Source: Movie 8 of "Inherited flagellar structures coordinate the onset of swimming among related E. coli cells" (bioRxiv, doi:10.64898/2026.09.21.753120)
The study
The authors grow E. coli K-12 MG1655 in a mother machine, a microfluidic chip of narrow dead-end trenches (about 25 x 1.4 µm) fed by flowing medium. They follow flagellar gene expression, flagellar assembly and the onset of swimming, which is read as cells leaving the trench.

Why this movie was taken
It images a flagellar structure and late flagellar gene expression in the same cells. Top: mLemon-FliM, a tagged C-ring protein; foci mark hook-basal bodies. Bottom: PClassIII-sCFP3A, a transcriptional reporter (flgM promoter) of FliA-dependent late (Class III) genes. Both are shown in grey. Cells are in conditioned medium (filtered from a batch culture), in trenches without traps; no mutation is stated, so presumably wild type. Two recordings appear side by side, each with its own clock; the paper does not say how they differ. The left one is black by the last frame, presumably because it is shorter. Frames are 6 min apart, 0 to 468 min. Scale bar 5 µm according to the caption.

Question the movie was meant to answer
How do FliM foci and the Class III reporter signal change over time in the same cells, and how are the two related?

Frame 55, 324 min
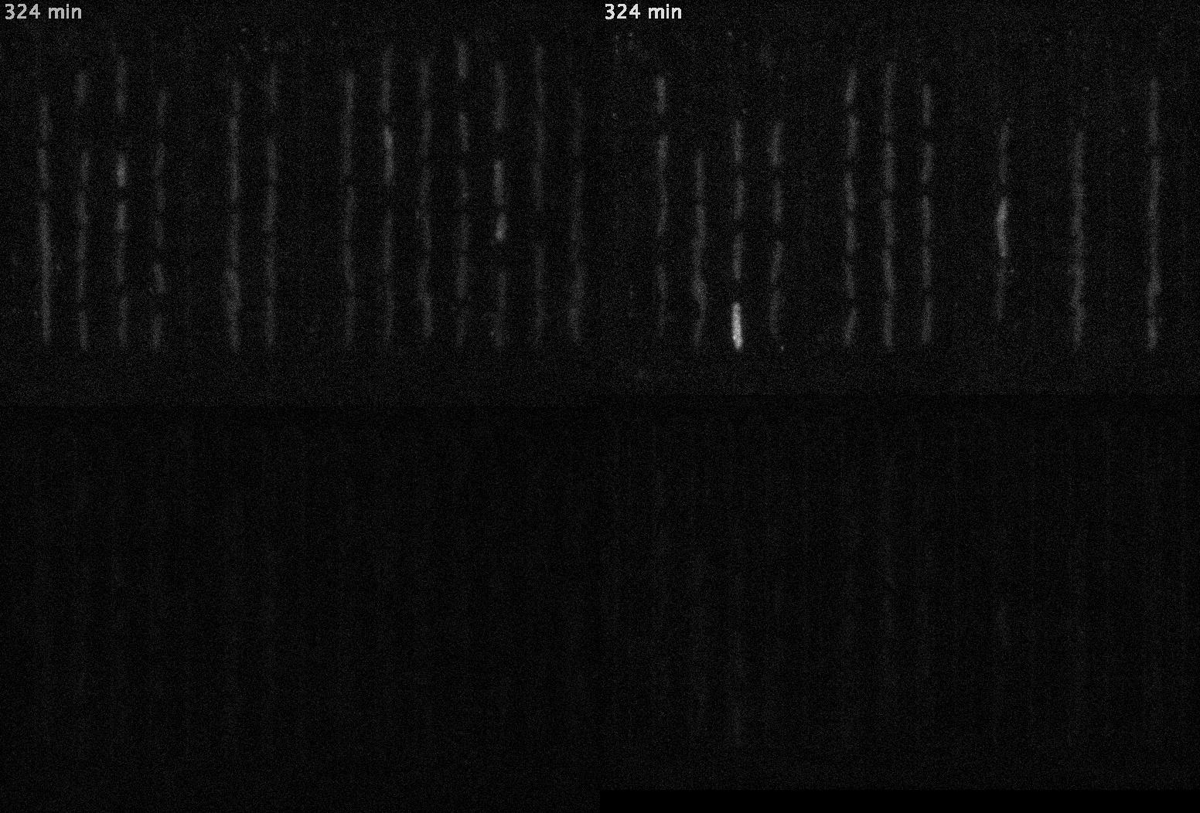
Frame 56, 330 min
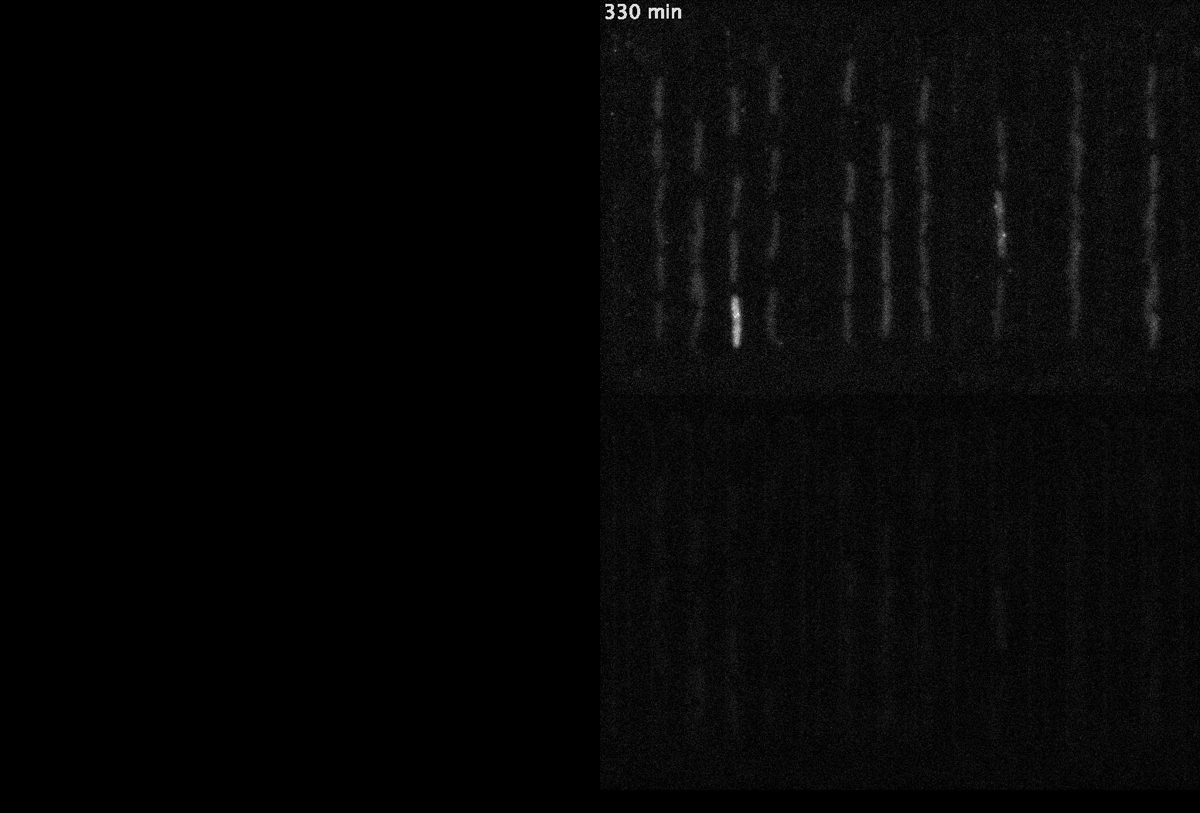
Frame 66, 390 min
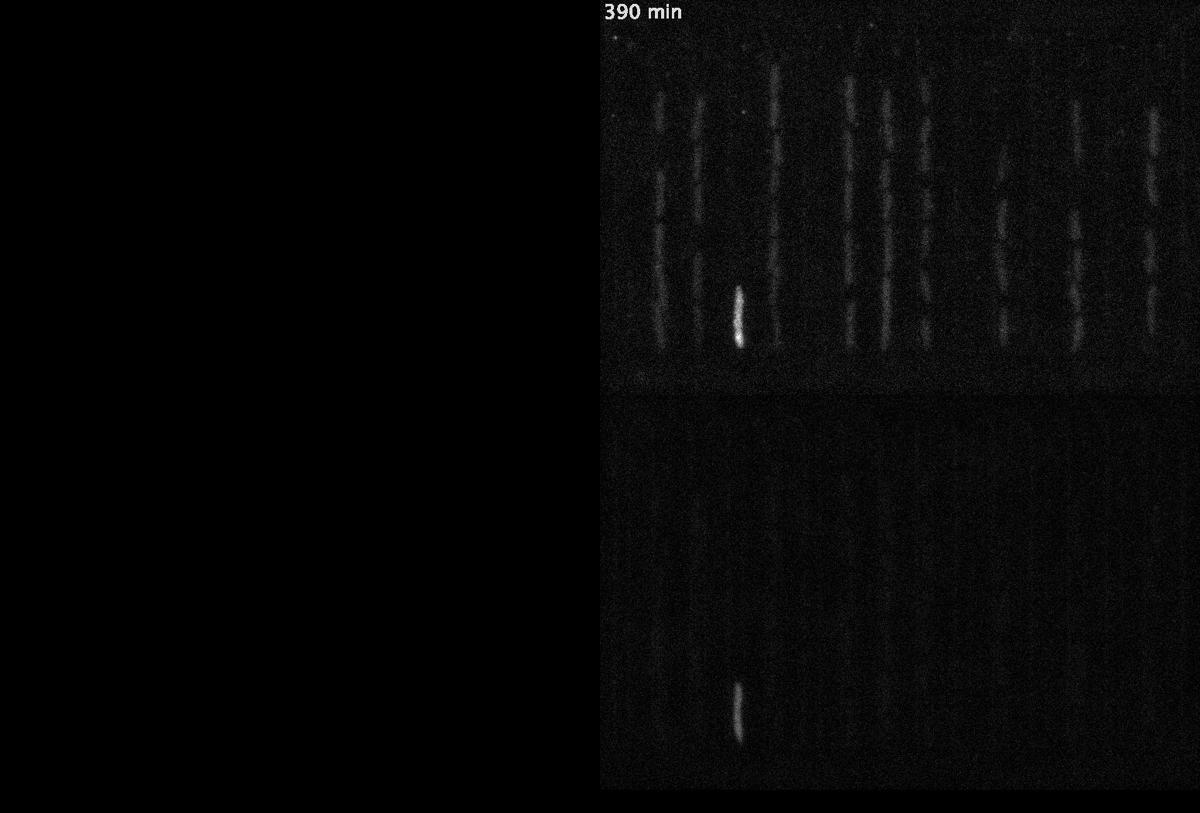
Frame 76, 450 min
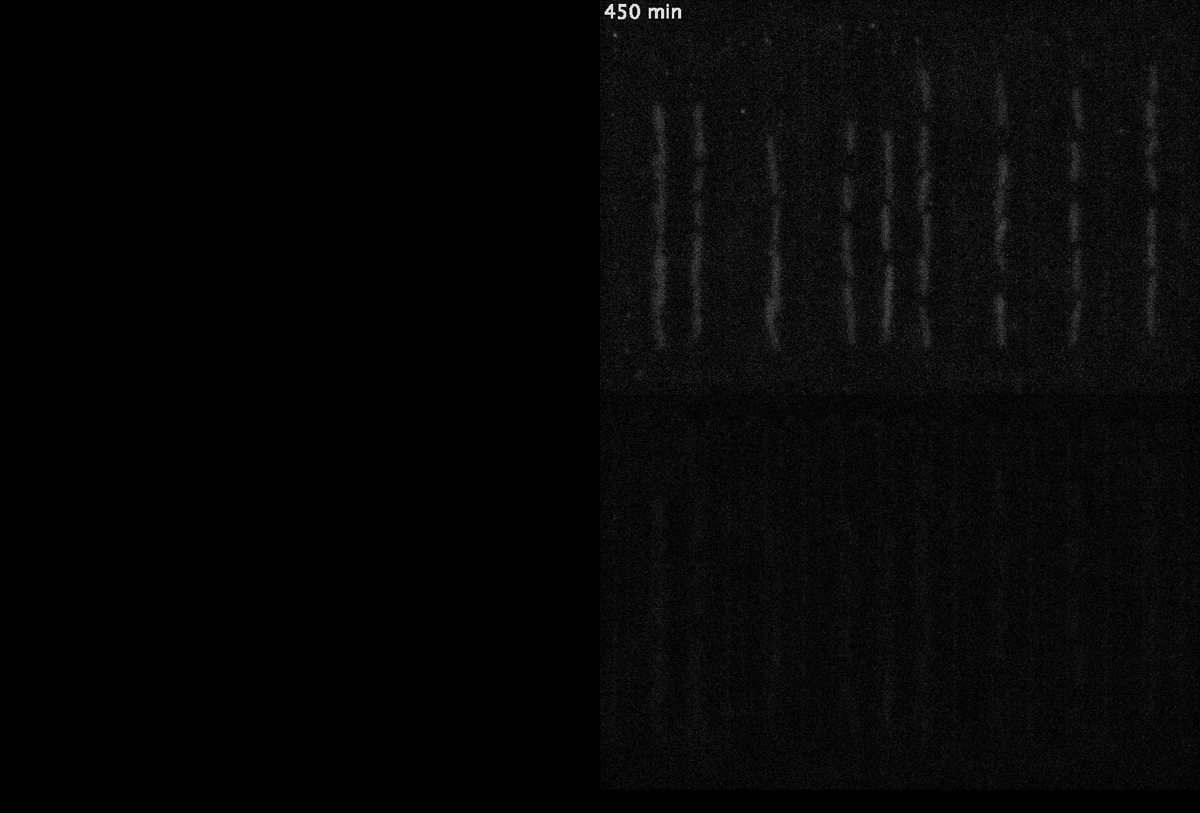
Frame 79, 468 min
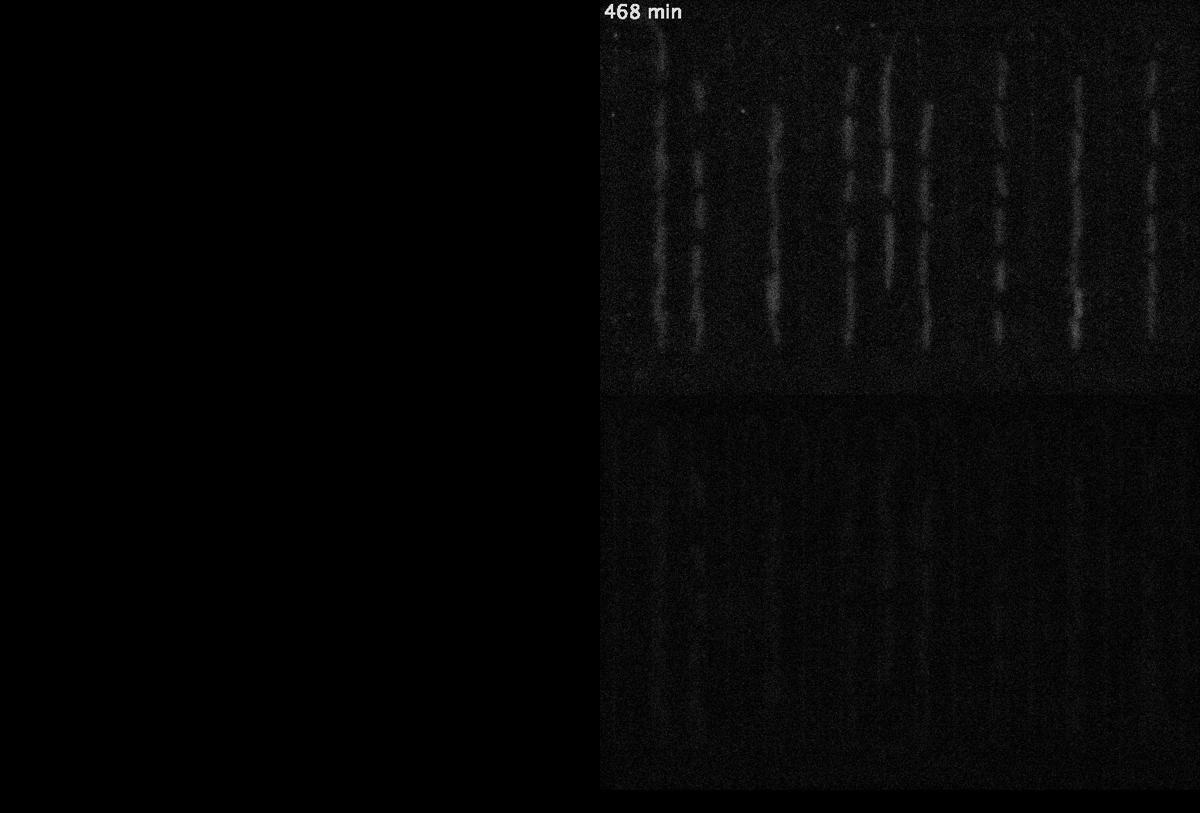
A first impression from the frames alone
The sister with less FliM and later Class III leaves first; the stronger one stays although its path is open. The dead-end sister turns on Class III at 366 min with about twice the FliM. The mouthward sister follows at about 378 to 384 min, divides, and its progeny are gone by 390 min. The dead-end cell then sits alone at 390 and 396 min with nothing ahead of it, brighter in both signals, and its daughters leave only at 414 to 420 min, after division. Blocking by siblings cannot explain this last wait. Inference: departure may depend on filament or stator completion, on which pole carries flagella, on adhesion at the dead end, or on the division cycle. Exit time is therefore not a simple readout of late-gene level.

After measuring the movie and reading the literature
Brighter sister bacterium left its channel later
In one bacterial family, the sister with less flagellar-motor protein and a weaker late-gene signal left the channel first and the stronger one about 24 to 36 minutes later, but a second movie gives no sign that the stronger sister generally stays, and the paper already shows this order of leaving.

What could not be tested comes first: no filament, motor or sub-minute motion data exist in these movies, so the cause of the wait is open. Only one sister pair has FliM.

The observation holds in that pair. In the third trench of the right recording a cell divides at about 348 min into sisters with equal FliM. From 366 to 384 min the dead-end sister has 1.9 to 2.6 times the FliM of the mouthward one. It turns on the late-gene reporter first, at 360 to 366 min; its sister follows about 12 min later and reaches 0.56 of its level at 384 min. By 390 min the mouthward progeny and two uninduced cells are gone. The remaining cell is the dead-end sister, by continuous length and total FliM. It stays alone, is mid-channel at 414 and gone at 420 min: 24 to 36 min after its sister. 'After division' is too strong, because constriction and lifting start together near 402 min and the halves still touch at 414 min.

Passive clearance is unlikely. No column was cleared so deep in 1506 control frames. But this column was already short, and no frame shows the first sister swimming.

The general claim is weaker than my hand-picked count suggested. With a fixed rule on Movie 2, all bright cells vanish together in 19 steps. In the 10 trenches with open-end-first loss and an open path, the stayer is over 5% brighter in 3, equal in 2 and dimmer in 5. In two of the three, ordinary outflow is possible. So exit order in this sample does not favour the weaker sister, and some influence of level is not excluded.

Two explanations fit about equally. Either filaments and motors are finished after a variable wait, as slow, paused filament growth would allow; or the cell can already swim but presses on the end wall or returns. For the second, one Movie 2 pair seems to reach the mouth and go back. Against the first, the preprint's shorter delays with more FliM foci (Figure S8A) predict the opposite order. Gating by division rests on a few cells and was not tested.

The paper largely has this. Its text says that lineages were picked in which the cell nearest the opening left first and a deeper one followed. Figure S2B plots many. Figure 1F shows exits over a wide range of Class III, and Figure S5D shows 23% of Class III pulses without exit. What remains is the FliM ranking of one sister pair, an anecdote worth at most a count in the authors' own lineages.

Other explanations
DIVISION CYCLE gates exit, probability 0.08. For: M and D are dividing or just divided around exit; the other Movie 8 exits look long or paired. Against: some Movie 2 leavers look undivided (x145, x306, a check, by eye). No test of clustering was run.
PASSIVE loss of M by flow, or M pushed out by D, probability 0.1. Against: clearance control and D not washed out in the open trench. For: the column was already short, and no frame shows M swimming.
IDENTITY SWAP, probability 0.01. Against: length and total FliM continuous.
READER'S GENERAL CLAIM, that exit time is no simple readout of late-gene level: fits Figure 1F (exits over roughly a four-fold range of Class III) and this lineage. But in Movie 2 the leaver was brighter in 5 of 10 trenches against 3 of 10, so some influence of level is not excluded.

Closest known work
SOURCE PREPRINT 10.64898/2026.09.21.753120 (opened) is nearest. Same: Figure S2B, open-end relative leaves first, deeper Class III-positive relative waits. Left as new: only the FliM and Class III ranking of one sister pair.
PMC13716390 (opened by keyword). Same: MG1655 lineages abruptly leave mother-machine channels, a motA mutant does not; sisters differ in promoter activity. Differs: no exit order against late-gene level.
PMC5951861 (opened by keyword). Same: variable, paused E. coli filament growth. Differs: no sisters, no exit.
PMC11836070, PMC3917375: abstracts only; flagellar investment or number and swimming in already motile cells.
Kim et al. 2020, cited in PMC13716390, did not come up in the search and was not read.

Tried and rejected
Withdrawn: my hand-picked Movie 2 count (5 of 8 stayers as bright or brighter), replaced by the fixed rule of a check, and x574 as an example of waiting without motion (its pair seems to swim and return). Corrected: the wait (24-36 min, not 12-24) and D's onset-to-exit time (48-60 min). Rejected: sister swap and saturation. First clearance control was contaminated by empty trenches and redone. Limits of a check: display-scaled green channel, 5% cut is arbitrary, it does not prove kinship, x489 gives 3 of the 12 open-path steps, and slow fading or outflow can count as leaving.

